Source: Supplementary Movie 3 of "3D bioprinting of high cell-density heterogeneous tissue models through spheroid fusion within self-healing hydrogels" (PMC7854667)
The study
The authors print spheroids into a self-healing hydrogel, where they fuse into larger tissues. They use this to model heart scarring, with spheroids of human iPSC-derived cardiomyocytes and primary human cardiac fibroblasts.

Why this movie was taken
It characterises single spheroids before they are used for printing. "Healthy" spheroids are 4:1 cardiomyocytes to fibroblasts and "scarred" ones 1:4 (5000 cells seeded in total), imaged at about 3 days. Cells are loaded with the calcium dye Cal 520, brighter when intracellular calcium rises. Signal is shown in false colour, apparently dark blue for low and green to yellow for higher; no colour key is given. The area outside the tissue was masked to black. The first and last frames each show one different spheroid, so the two types probably play one after the other, healthy first by caption order; this is not confirmed by a label in these frames. Spinning disk, 4x objective, acquired at 50 frames per second; playback speed and scale are not stated.

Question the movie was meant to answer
How does calcium signal vary over time and across the spheroid in each of the two cell mixes?

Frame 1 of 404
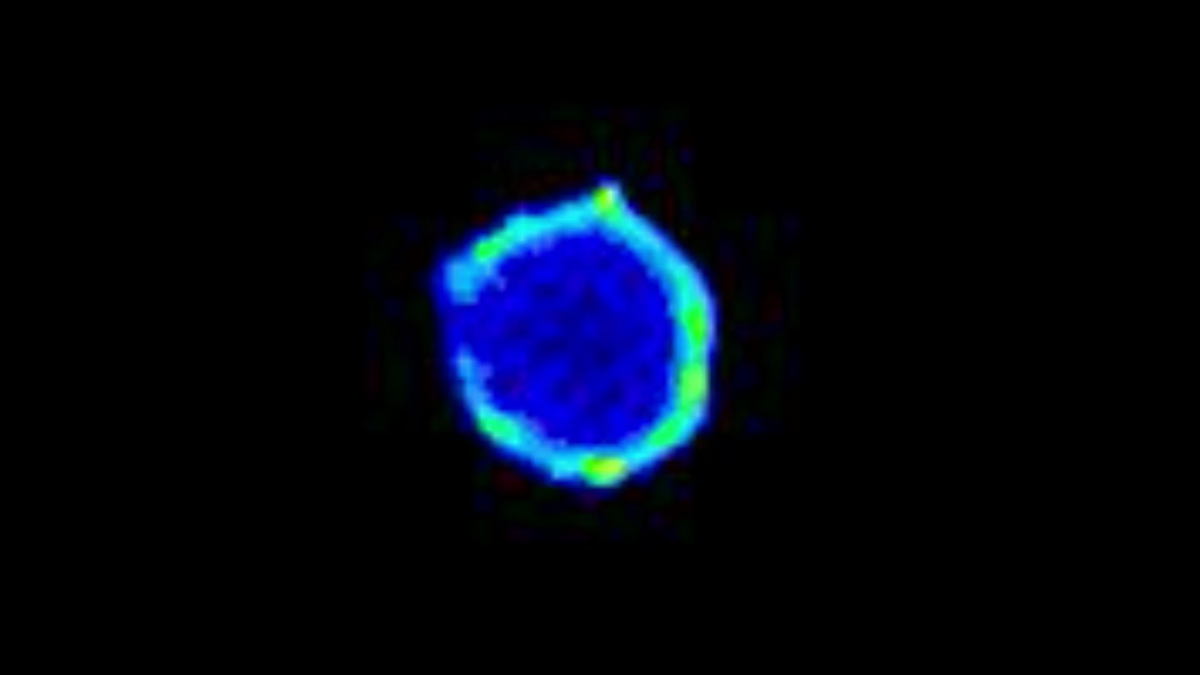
This spheroid packs about 5000 seeded human cells, iPSC-derived cardiomyocytes mixed with cardiac fibroblasts, into one compact ball; by caption order it is probably the healthy, 4:1 mix. In cardiomyocytes generally, each action potential opens L-type calcium channels, and the entering calcium triggers a larger release from the sarcoplasmic reticulum, driving contraction before SERCA and the sodium-calcium exchanger clear it. Gap junctions pass the depolarisation from cell to cell, so a well-coupled ball should flash almost as one. Fibroblasts do not fire action potentials, and in excess they can separate myocytes or load them electrically, which is why the two mixes are compared for rhythm and synchrony.

Here Cal 520 reports strong signal in the outer cell layer, with several brighter patches, while the core is uniformly dim and one stretch of the rim is weak. The patches may be cells with more calcium or simply more dye. The dim core does not show that inner cells are quiet, because dye and light both penetrate dense tissue poorly. One frame cannot separate resting calcium from a beat in progress; if the rim brightens and fades together in later frames, that would indicate coupled, beating myocytes.

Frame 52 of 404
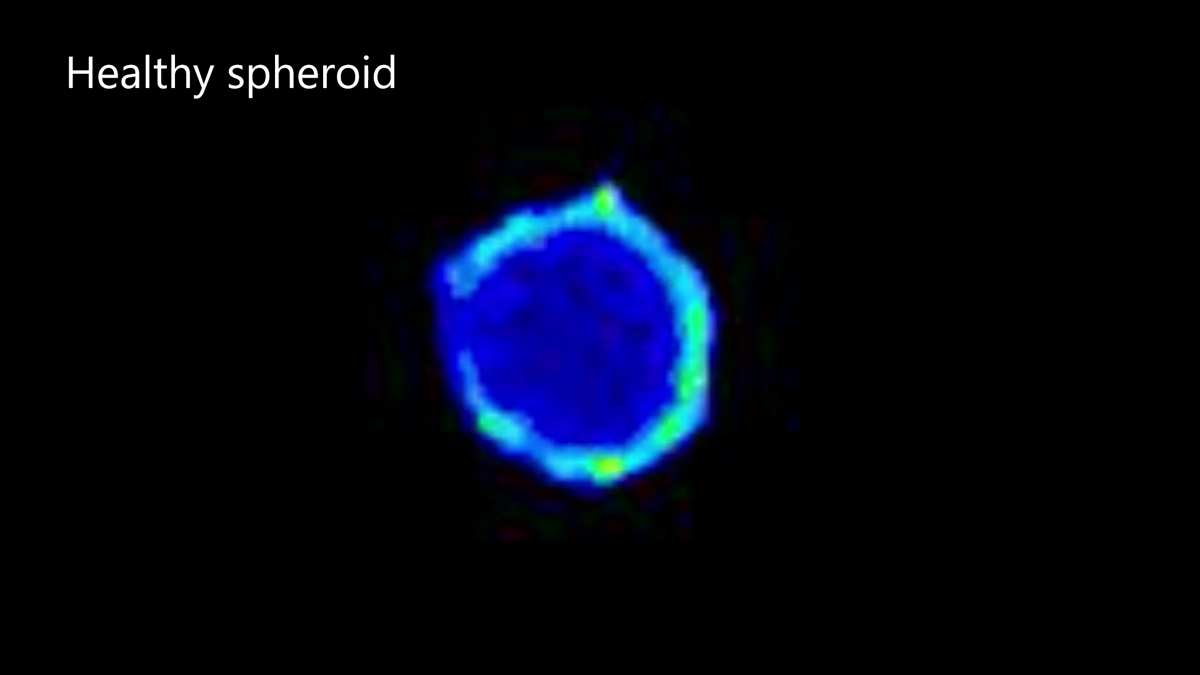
The healthy spheroid, now confirmed by its label, is beating as one unit. Cal 520 reports two complete calcium transients: the whole rim surges together, including the stretch that looked weak at rest, then falls back to the same low level each time. The first frame therefore showed calcium nearly at its low point, a few frames before a beat.

The near-identical repeats, about 26 frames apart, suggest one regular pacemaker rhythm spreading through gap-junction-coupled cardiomyocytes. All parts of the rim begin to rise in the same frame, so no travelling wave is resolved. That is expected: conduction even at a slowed 100 mm per second, as in rat myocyte strands loaded with coupled non-excitable cells (PMC7113375), would cross a ball a few hundred micrometres wide within one camera exposure. Calcium climbs from baseline to peak in about four or five frames but takes most of the remaining cycle to clear, as expected for rapid sarcoplasmic reticulum release followed by slower SERCA and exchanger removal.

The core also brightens with each beat, so inner cells may be participating, although light scattered from the rim could contribute. The brighter rim patches return in the same places, favouring fixed differences in dye loading or cell packing over independent firing.

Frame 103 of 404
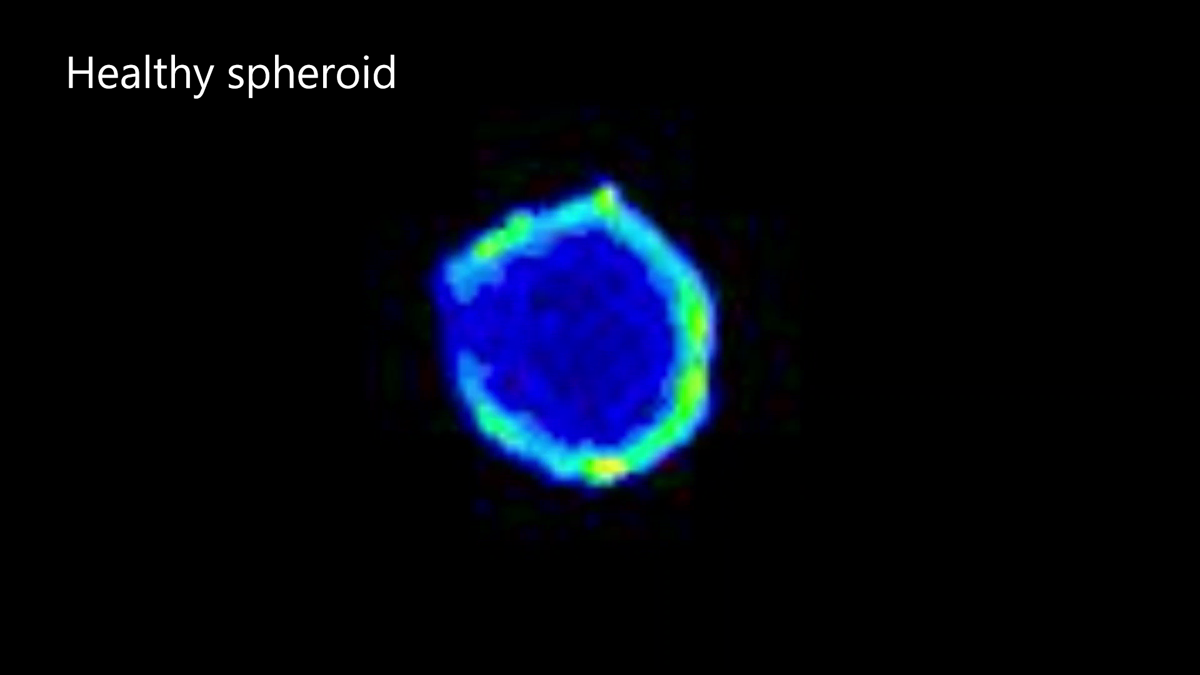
The healthy spheroid fires two more whole-ball calcium transients, nearly identical to each other and to the earlier pair, with no skipped or extra beat. The 26-frame spacing would be roughly half a second, or nearly two beats per second, if every acquired frame is shown. That is possible but unconfirmed, and brisk for iPSC-derived cardiomyocytes, which often beat more slowly.

The weak stretch of rim rises in the same frames as the rest but peaks lower, which points to less dye, fewer myocytes or a different focal depth there rather than failed conduction. Peak size around most of the rim cannot be compared because Cal 520 reaches the top of the display scale.

The current frame comes about 20 frames after the last upstroke, in the slow tail of clearance, so its slightly raised calcium needs no new release to explain it. Such steady repetition suggests that SERCA and the exchanger remove about as much cytosolic calcium as each beat delivers.

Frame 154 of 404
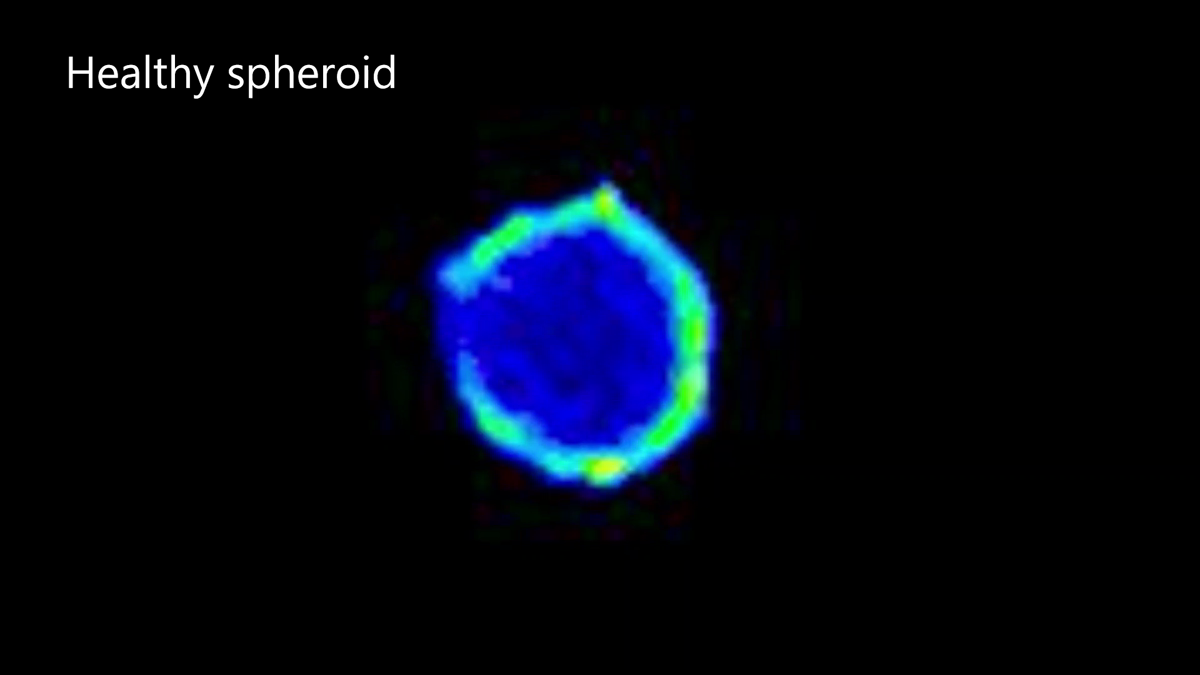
The healthy spheroid keeps its rhythm: two more calcium transients sweep the whole rim, bringing the visible total to six, still about 26 frames apart. Cal 520 returns to nearly the same low level after each beat, so release and removal remain balanced, with no sign of calcium overload. The weak stretch of rim, which stays below the top of the display and so can show peak size, gives no alternation of strong and weak beats.

The core's signal also rises and falls with each beat, but its centre stays dimmest and the zone just inside the rim keeps raised signal longest. That could look like calcium clearing from the centre outward. More probably, a graded signal, stronger near the rim because of dye penetration or scattered light, is dropping everywhere together. The outline barely changes, so this movie reports calcium cycling rather than how strongly the myocytes contract.

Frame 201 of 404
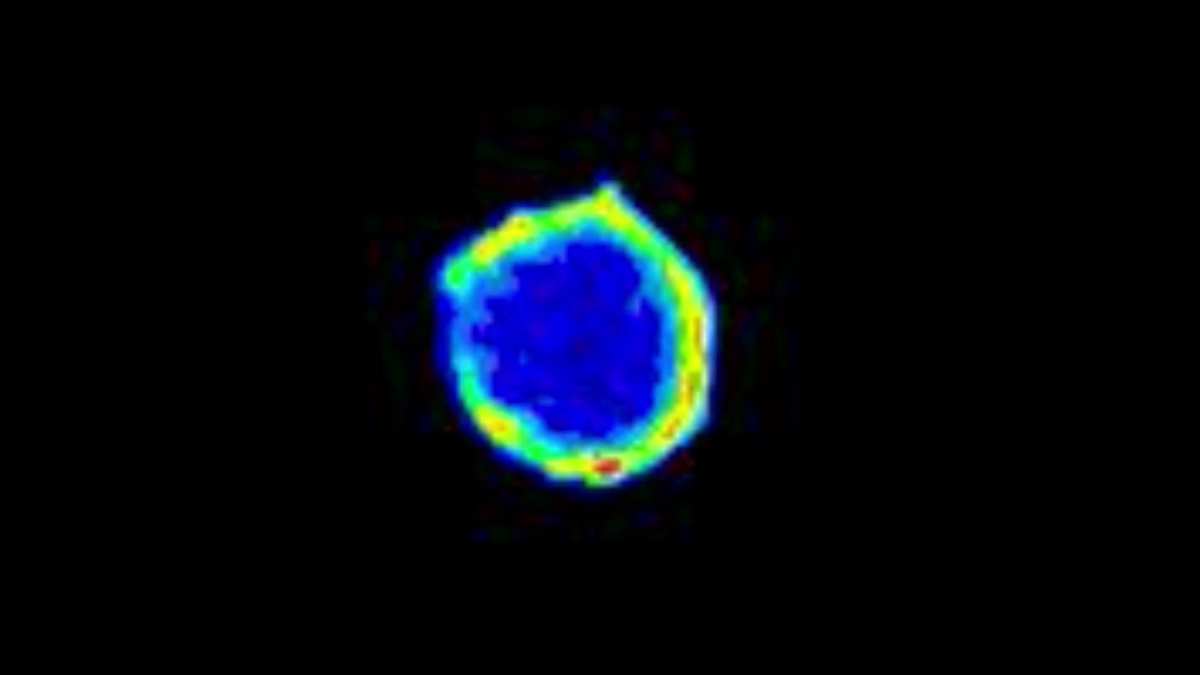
The healthy spheroid completes one more whole-ball calcium transient and is partway down from another, eight beats in all. The label has gone, but the same bright rim patches and weak stretch show that this is still the healthy ball.

Calcium rises from trough to peak within about five frames, then declines over most of the 26-frame cycle. The fall is steep at first and slows into a tail, levelling only for about the last five frames before the next surge. SERCA and the sodium-calcium exchanger therefore seem to have just enough time to bring calcium close to its floor before the next action potential arrives, and the low at the last note was a few frames short of that floor. Calcium binding by the dye could also prolong the apparent decay.

The current raised signal is mid-clearance, closely matching the same stage one beat earlier, so it does not indicate calcium overload.

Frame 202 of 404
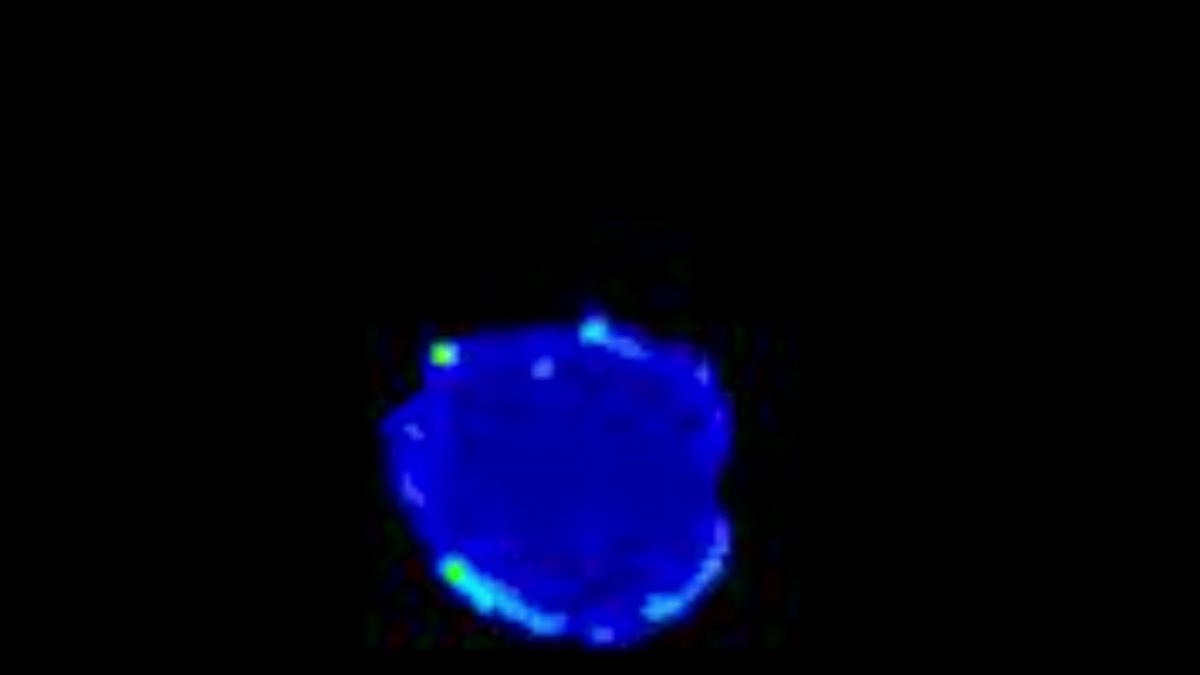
The movie has switched to a different spheroid between these two frames, so the drop in Cal 520 signal is not the healthy ball relaxing. By caption order this is probably the scarred mix, about one cardiomyocyte to four fibroblasts, though no label confirms it yet.

Most of this ball's rim and all of its core report low signal, with only a few bright spots and short arcs at the edge, unlike the nearly continuous bright rim of the healthy ball. That would fit scattered myocytes among fibroblasts that do not fire, but the spots could equally be well-loaded or damaged cells with steadily high calcium, and the ball may simply be between beats. If the spots pulse separately, coupling is probably poor; if they pulse together, conduction survives despite the fibroblasts.

The outline is broader and more notched, perhaps from uneven compaction, but one spheroid cannot tie that to the mix.

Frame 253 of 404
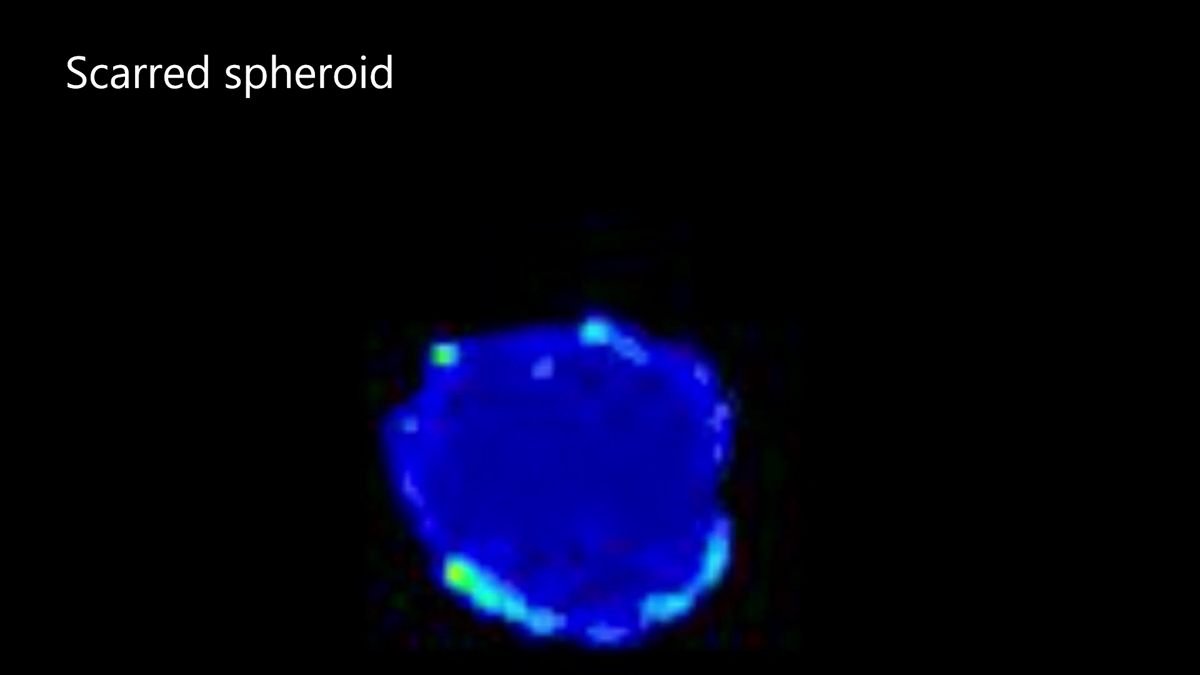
The scarred spheroid, now labelled, fires one calcium transient in which separate stretches of rim rise together while others stay nearly silent. Cal 520 jumps in the same frame in the arcs on both sides of the notch and in the long lower arc, and more weakly in two bumps opposite the notch. This simultaneous onset suggests that surviving myocyte paths couple them, possibly out of the focal plane, despite the fibroblasts.

The rim between the two small upper spots barely responds, apart from one tiny patch that brightens with the beat. This fits fibroblast-rich tissue with a few myocytes, but also poor dye loading. The isolated upper spot farther from the notch does not change with the beat, so it is probably well-loaded or damaged cells; the other, at the end of the arc above the notch, brightens only slightly, perhaps by light from that arc.

The arc above the notch reaches its peak within about two frames and fades early, while the lower arcs take about five frames and stay near peak longer, so activation or calcium clearance differs regionally. The core barely brightens.

Calcium has fallen most of the way but is still clearing in the lower arcs. No second beat has come 28 frames after the first, slightly longer than the healthy ball's whole cycle, if playback speeds match. One beat cannot show whether the rhythm is slow or irregular.

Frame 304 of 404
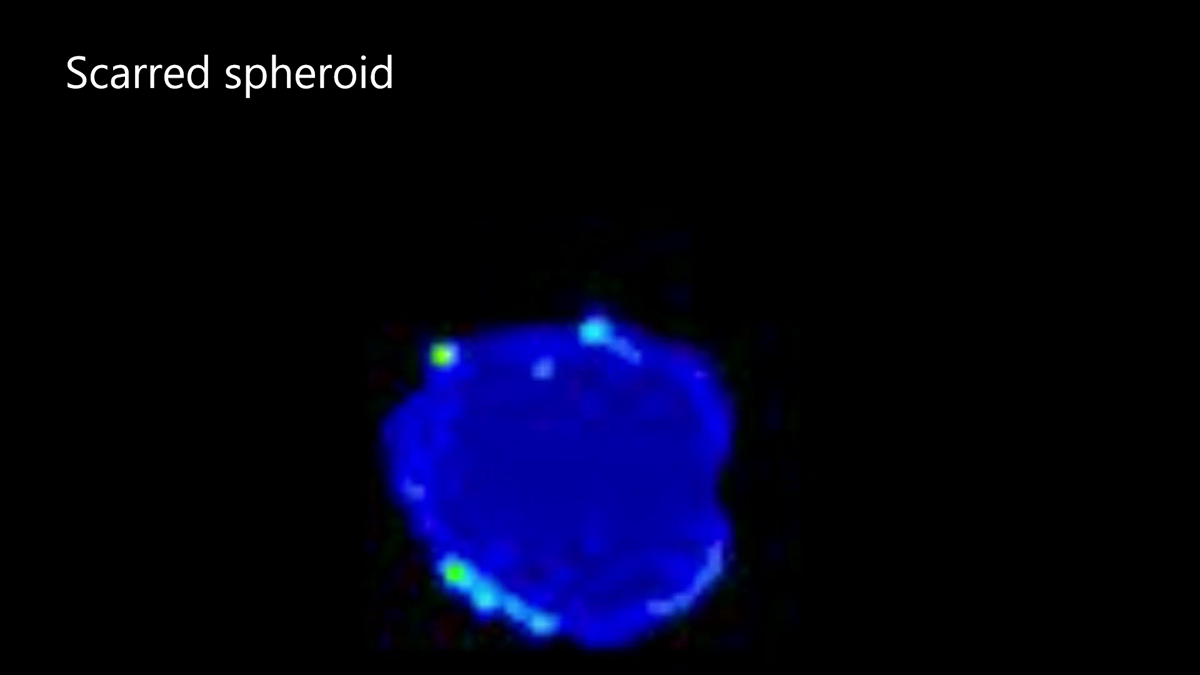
The scarred spheroid stays in a long pause between beats: no new calcium transient appears over about 51 frames, roughly two full cycles of the healthy ball if playback speeds match. Its myocytes are instead finishing clearance. Cal 520 drops further in the arc below the notch and in the faint rim above it, then nearly levels off about halfway through the interval. This ball therefore rests on a long plateau, where the healthy one levelled only briefly before its next beat.

The lower arc opposite the notch dims only a little and stays bright at rest, so part of its signal is a steady offset, from heavier dye loading or raised resting calcium. The small upper spots persist too, which suggests that most of their signal does not depend on beating.

The pause probably reflects fewer pacemaking myocytes, or fibroblasts electrically loading them. In neonatal rat co-cultures, beat frequency falls as the fibroblast fraction rises (PMC4632504). Without a second beat, a slow regular rhythm and an irregular one remain equally possible.

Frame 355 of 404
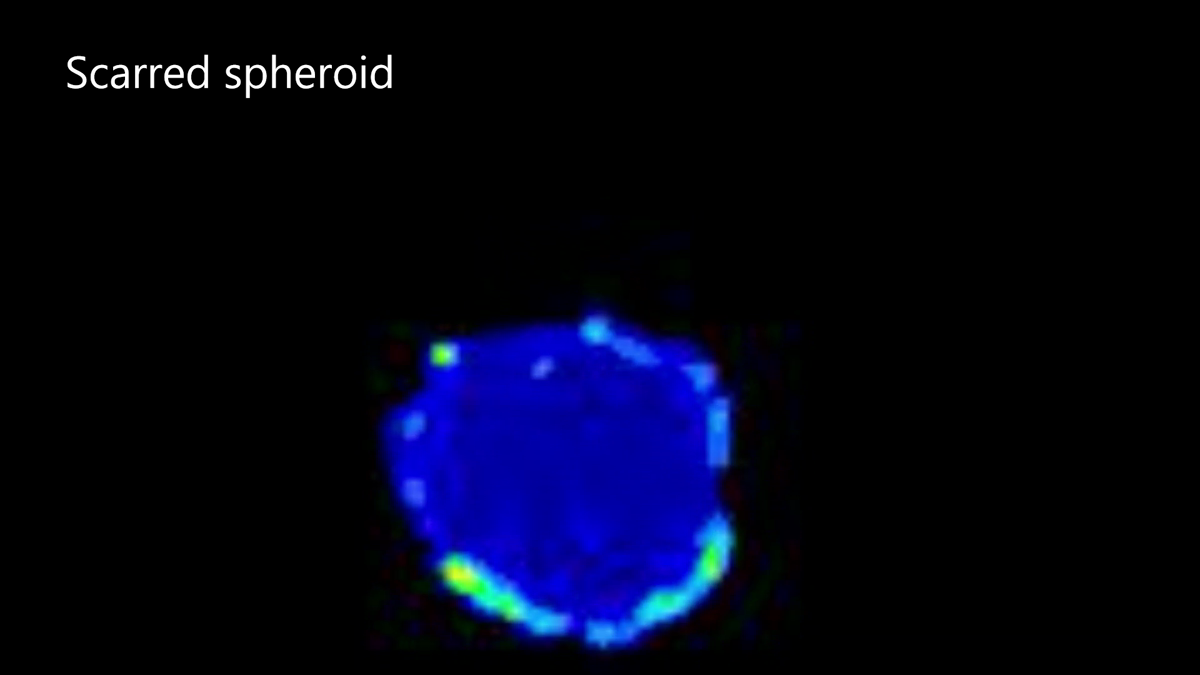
The scarred spheroid fires its second calcium transient, ending the long pause. Cal 520 jumps within a single frame, and peaks about five frames later, in the same places as before: the arcs on both sides of the notch, the long lower arc and, weakly, the two bumps opposite the notch. Recruitment of the same set suggests fixed conducting paths between myocyte-rich stretches, rather than independent pacemakers coinciding by chance. The two beats are 112 frames apart, a little over four times the healthy cycle at equal playback, so this ball is clearly slower; one interval still cannot show regularity.

The arc above the notch again nears its peak first and fades first, while the lower arcs climb longer and hold near peak before declining, and all are still clearing now. This repeatable lag could reflect slightly earlier activation there or, perhaps, faster calcium release and removal. Most of the upper rim again stays silent, except the same tiny patch between the two spots, which brightens as it did in the first beat. The spot farther from the notch shows no clear beat. The core brightens only faintly, far less than the healthy ball's, although limited dye and light penetration could hide activity there.

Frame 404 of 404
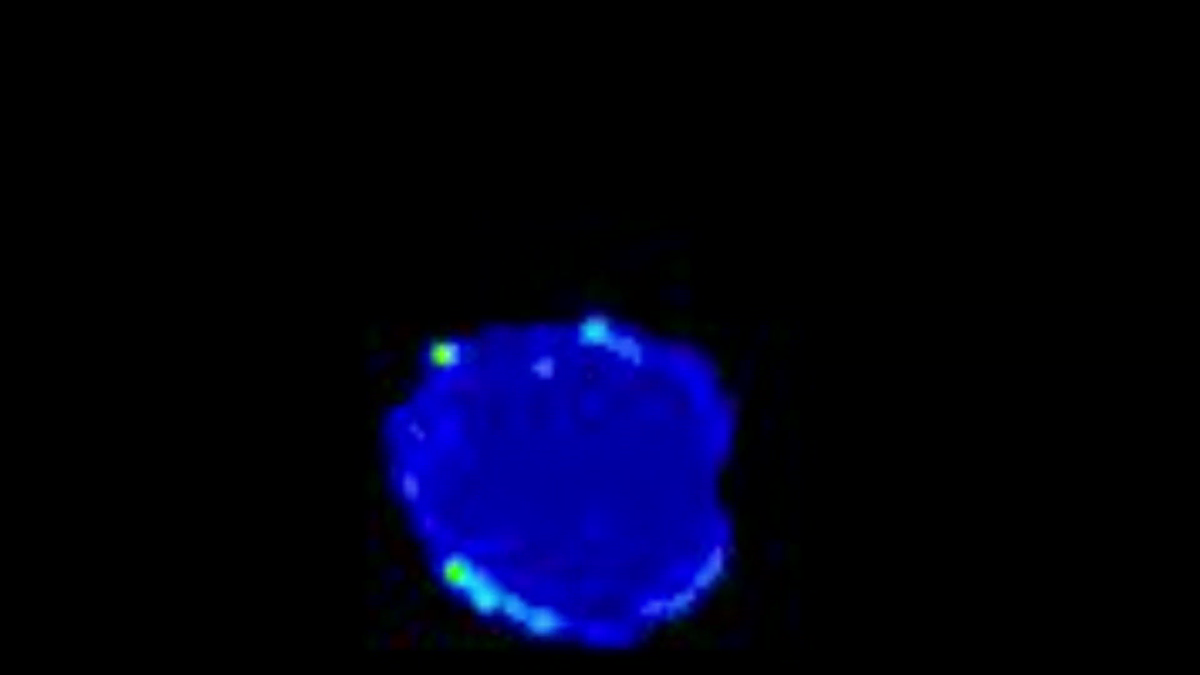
The scarred spheroid spends this interval clearing its second calcium transient, and the movie ends without a third. Cal 520 falls first in the arc above the notch, nearly to background within about 24 frames, then more slowly in the arc below it. The lower arc opposite the notch dims but stays bright, again suggesting a steady offset beneath its beat. A brief late brightening affects the silent upper spot as well as the beating rim, and similar flickers occur throughout the pause, so it is probably signal fluctuation rather than a small beat.

Decline in the lower arcs continues for longer than a whole healthy cycle, at equal playback. The arc above the notch, however, loses the first half of its signal about as fast as the healthy rim, while the lower arcs take several frames longer. That could mean slower SERCA and exchanger removal in some stretches, but the false colour is not a linear calcium scale and the healthy ball's decay was always cut short by its next beat, so the two are not directly comparable.

Overall, the healthy ball fired eight near-whole-rim beats, the scarred one only two, in separated stretches. This fits sparse myocytes with fibroblasts loading or interrupting them, but one spheroid per mix cannot establish the cause.

